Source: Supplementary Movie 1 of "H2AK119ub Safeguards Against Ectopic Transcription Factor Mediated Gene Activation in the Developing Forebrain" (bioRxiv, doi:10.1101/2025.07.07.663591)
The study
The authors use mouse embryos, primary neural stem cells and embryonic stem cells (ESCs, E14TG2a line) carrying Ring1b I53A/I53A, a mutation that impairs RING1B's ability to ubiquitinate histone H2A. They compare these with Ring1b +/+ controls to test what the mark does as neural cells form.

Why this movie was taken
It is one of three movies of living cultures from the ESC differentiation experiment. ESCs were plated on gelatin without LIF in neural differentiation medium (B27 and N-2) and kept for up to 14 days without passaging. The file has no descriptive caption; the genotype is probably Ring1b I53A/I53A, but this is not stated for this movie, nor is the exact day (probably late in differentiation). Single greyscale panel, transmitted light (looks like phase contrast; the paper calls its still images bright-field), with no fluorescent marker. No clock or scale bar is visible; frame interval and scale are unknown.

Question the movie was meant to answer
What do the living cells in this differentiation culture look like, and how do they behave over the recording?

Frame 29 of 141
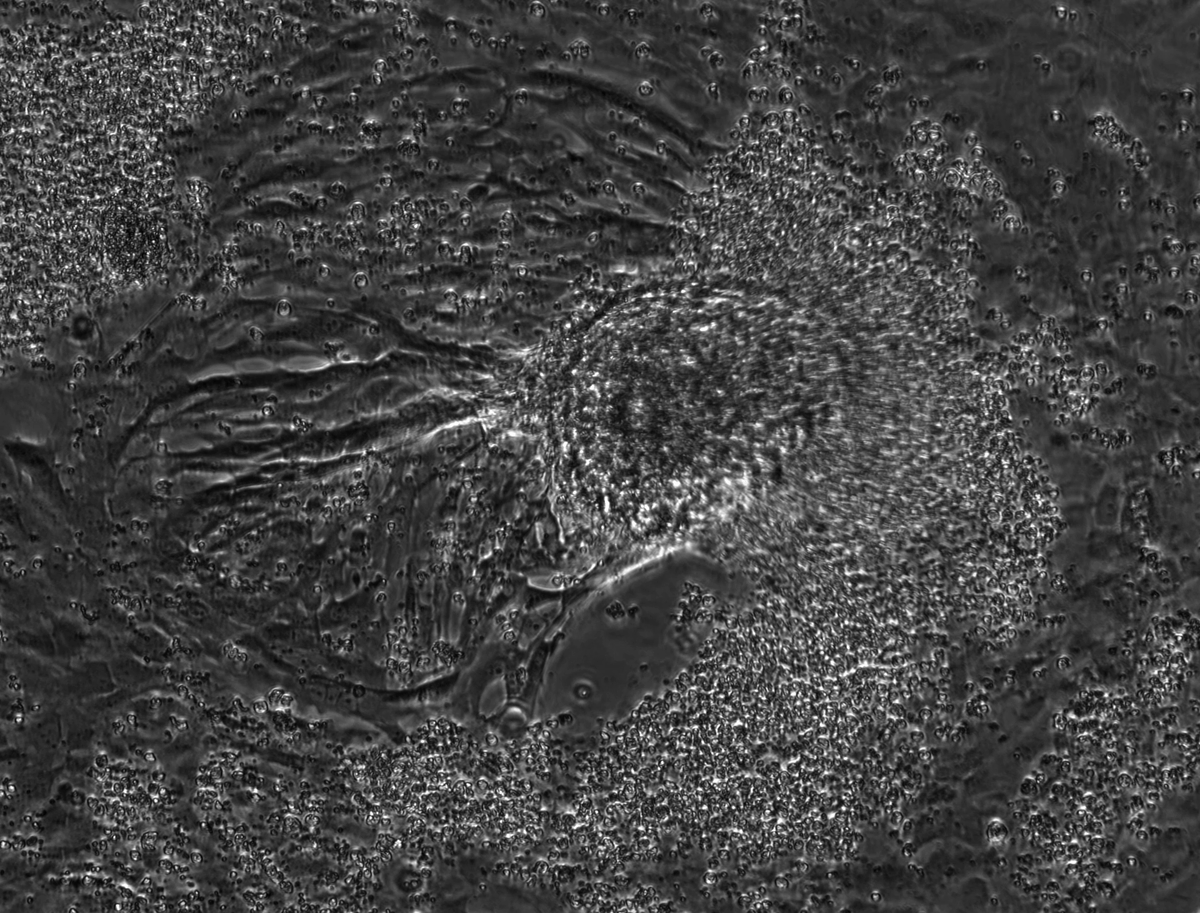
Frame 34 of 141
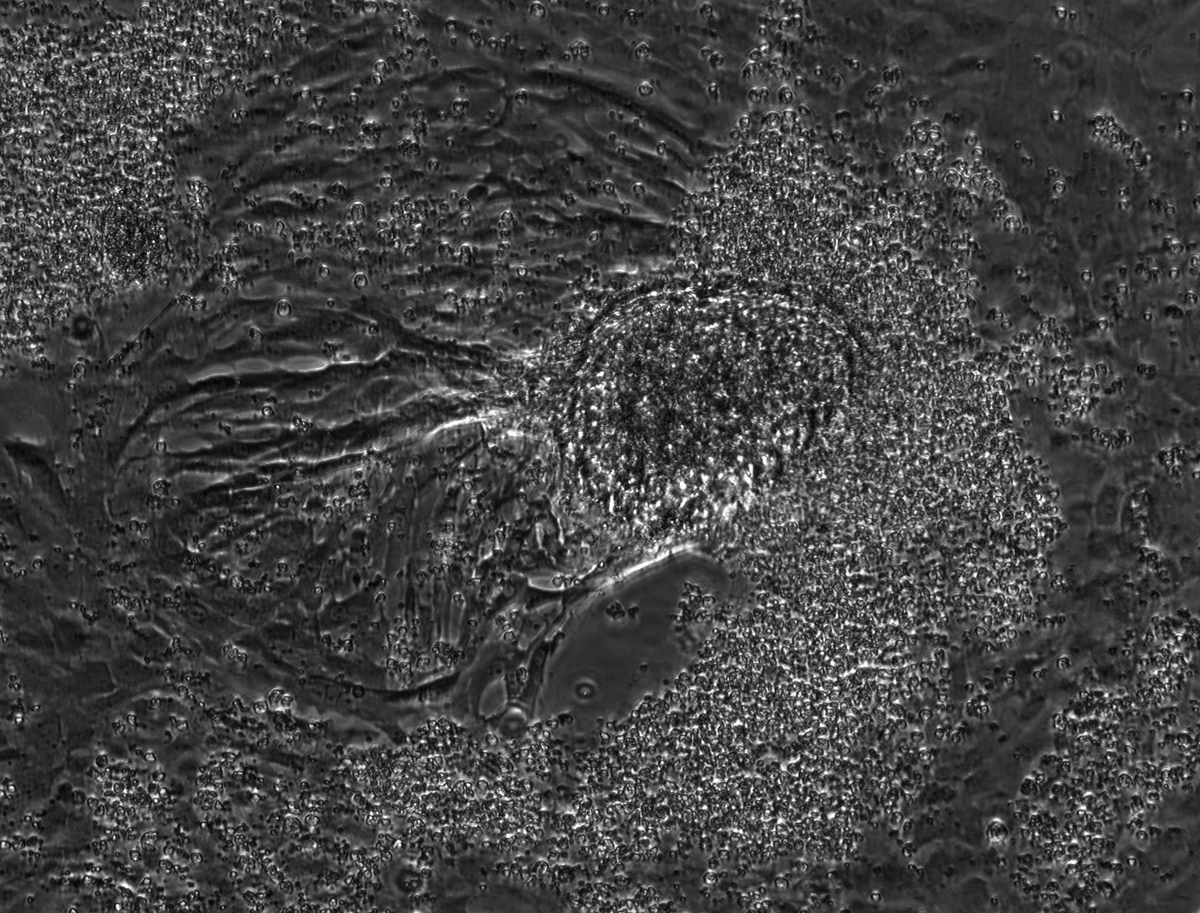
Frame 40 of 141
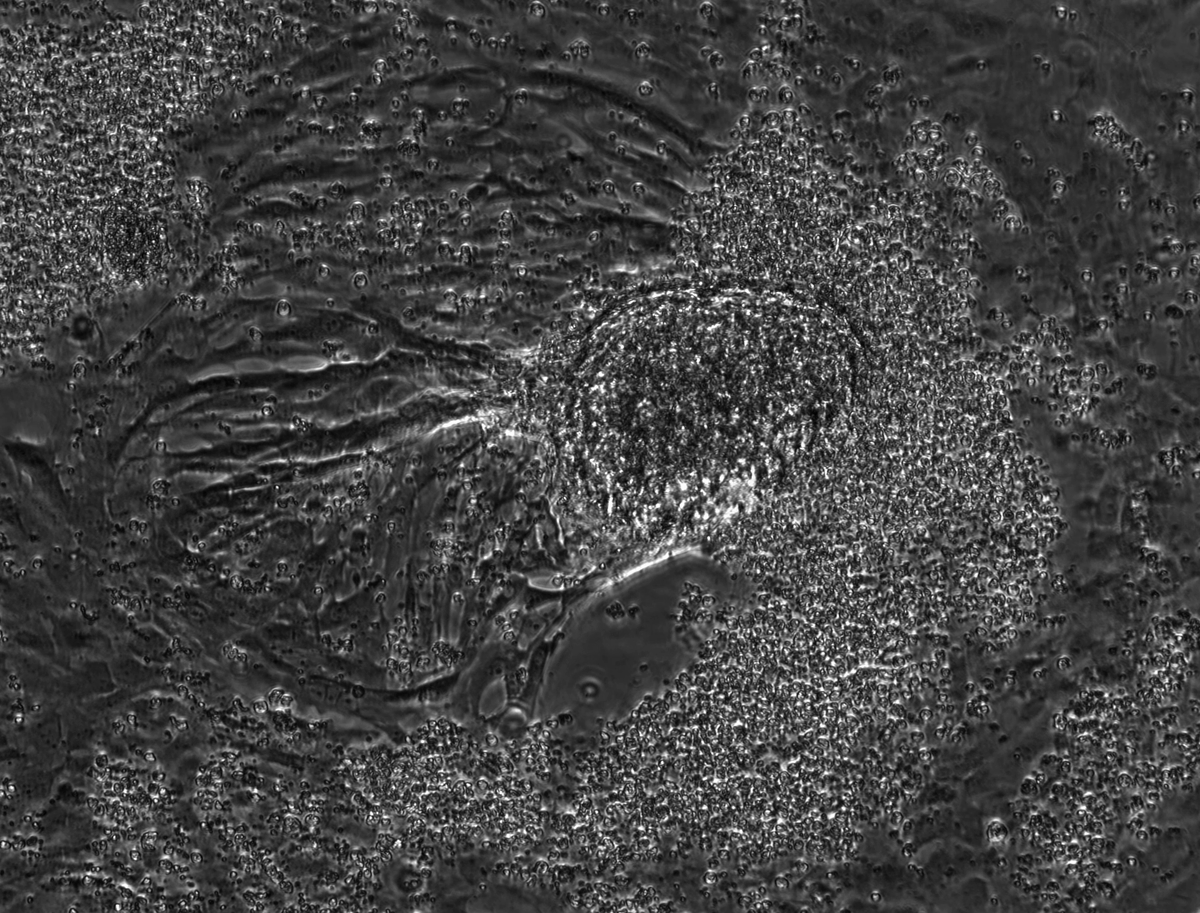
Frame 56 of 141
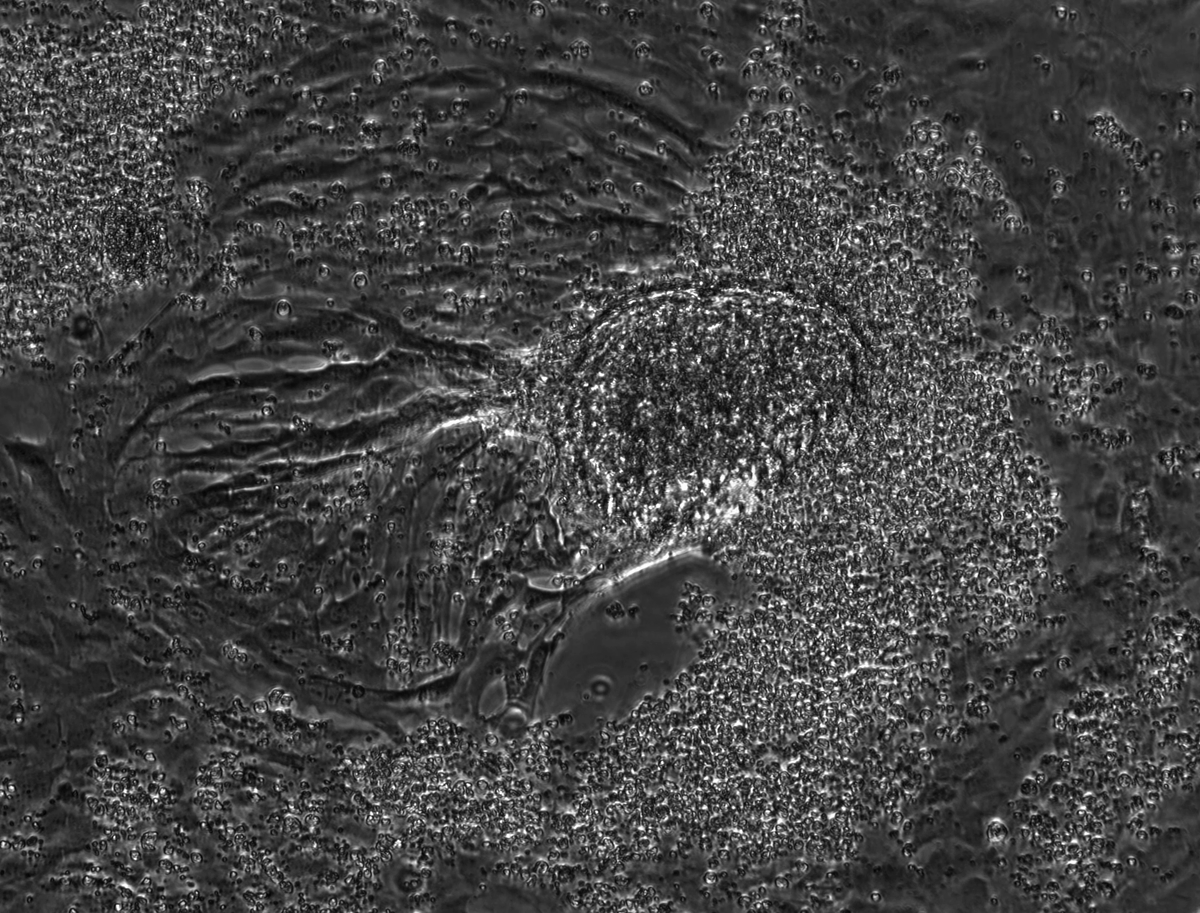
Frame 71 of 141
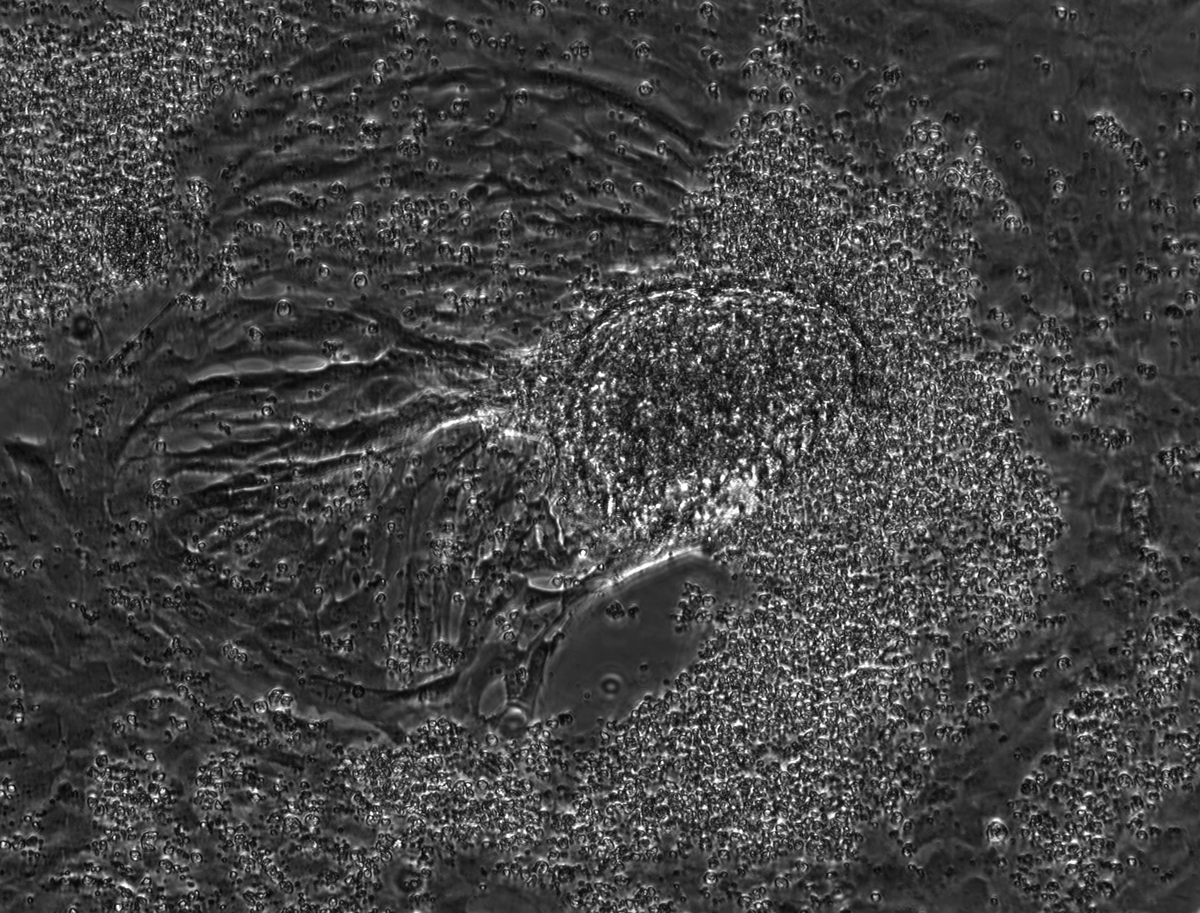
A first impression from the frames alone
Three onsets are evenly spaced, pointing to a slow internal pacemaker. Seen: onsets fall at frames 29, 73 and 118, intervals of 44 and 45 frames. The blur phase differs (a faint softening at 28 and strong streaks at 29, early blur at 73 and late blur at 74, strong streaks at 118), and allowing for this makes the intervals agree to about half a frame. The third onset arrived where the first interval predicted. Inference: self-timed firing is favoured over sporadic twitching. Three onsets are few, and a periodic external stimulus such as illumination or incubator cycling is not excluded. My earlier summary put another movie of this study at 42 to 43 frames, so a shared external driver deserves a check.

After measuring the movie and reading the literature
Ectopic heart-like cell mound beats at even intervals
A mound of cells in a stem-cell culture meant to become neural contracted as one unit three times at nearly equal intervals, which fits the spontaneous beating the paper already reports; whether the rhythm is slow or set by an internal pacemaker is untested.

Several tests the pacemaker claim needs could not be run. There is no clock, drug, calcium record, identified wild-type movie or second separate beating mound. The pacemaker's site, mechanism and true rate are therefore untested.

What is seen is simple. In the main movie one mound, with the sheet and bundles attached to it, pulls inward and relaxes three times. Frame differences rise about twentyfold at frames 29, 73-74 and 118 while distant areas stay quiet. Two intervals, about 44.7 and 44.5 frames, agree within about half a frame by three measures. Three random events would match that well in 1-2% of cases, but a rhythm with 5-10% variability would do so in 6-13%. Two intervals show near-even spacing, not precision.

The other movies support repeated beating but limit the claim. All three movies contract repeatedly. Movie 2 has intervals of 42.0 and 42.9 frames and an earlier one near 44 inferred from its opening relaxation. Movie 3 has eight intervals averaging 6.7 frames with a CV of 10% after correcting a repeated pair of frames, so tight spacing holds in one of three movies. Movies 2 and 3 also contain playback faults, making frame counts an imperfect clock.

A shared external driver was the first reader's main worry. Movies 1 and 2 have similar frame periods, which favours it. Against it, movie 3 differs in rate and is irregular, its contractions are only about three times narrower while its period is 6.6 times shorter, and brightness does not step at onsets in movie 1. In movie 2 one zone follows another by about four frames in three of three beats. This is an abrupt step, not a smooth wave, and movie 1 is synchronous within a frame, so no leading site was located. The driver is unlikely but not excluded.

The best explanation is spontaneous beating of ectopic cardiomyocyte-like tissue. 'Slow' is unsupported: at an assumed 30 frames per second the rate would be about 40 per minute, close to published mouse ESC-cardiomyocytes.

The paper reports these clusters as spontaneously contractile and beating in mutant but not control cultures, citing these movies. Figs 3-5 and S3-S5 plot no beat trace. The nearest result, interbeat intervals from video of cardiomyocyte clusters, is established. Slower hearts in rnf2-null zebrafish make a mutant rate effect conceivable, not shown. What remains new is a frame-unit measurement of a known behaviour.

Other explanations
1. Shared external driver, such as illumination or incubator cycling (about 0.05). For: movies 1 and 2 have similar frame periods, movie 1 is nearly synchronous. Against: movie 2's measured intervals differ by 0.9 frame, movie 3 differs in rate and is irregular, no brightness step at onsets in movie 1. A driver invisible in transmitted light, or one triggering a single site, is not excluded.
2. Sporadic contraction evenly spaced by chance (about 0.03). For: only two intervals; movie 3 has CV 10%. Against: 1-2% chance for movie 1, movie 2 also near-even.
3. Playback artefact (about 0.01). For: movies 2 and 3 have faults (near-duplicate 137/138 and a skip near 132; frames 54-55 repeating 52-53). Against: in movie 1 no duplicates, blur phase differs between beats, and static regions stay still.
4. Contraction not cardiac, or triggered by neurons or skeletal-type muscle (about 0.03). Not tested in the pixels. The paper's Myl3, Myl7, Gata4 and Gata6 expression favours cardiac, but from bulk RNA, not this mound.

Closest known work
Nearest, PMC8178324 (passages opened): interbeat intervals and CV from video of cardiomyocyte clusters; mouse primary clusters 1.25 ± 0.17 s, hES clusters 1.57 ± 0.80 s. Same: clusters beating synchronously, measured by image motion. Differs: real clock, many beats, intended or primary cardiomyocytes.
PMC4575154 (opened): control mouse ESC-cardiomyocytes 43.1 ± 4.8/min. Differs: intended cardiac differentiation, pacemaker channel tested.
PMC10814988 (opened): mouse ESC-cardiomyocytes about 40 and 60 bpm at days 8 and 12.
PMC6042741 (opened): mouse ESC-cardiomyocyte rate about 1.7 Hz, reduced by ivabradine, ryanodine and 2-APB.
PMC8583368 (opened): rnf2-null zebrafish hearts beat more slowly, with disrupted conduction; same gene, but a true heart and complete protein loss. It makes a mutant rate effect conceivable, not shown here.
PMC10630410 (keyword search, no beating or cardiac match): Rybp loss derepresses non-neuroectoderm genes.
What is left as new: only the frame-unit interval measurement for these movies.

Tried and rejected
Precise spacing as a general property: rejected, movie 3 CV 10% after correction. Its 5.6 then 7.9 frame pair is not explained by the known repeat. Smooth conduction wave: not found; movie 1 near-synchronous, movie 2 an abrupt step. Shared driver: disfavoured, not excluded. Illumination flicker: no step at onsets. Focus or stage jolt: far region moves at most about 0.2 px with the beat, bottom-left region does not. Frame duplication: absent in main, present in movies 2 and 3. Unconnected mounds firing in or out of phase: could not be tested.

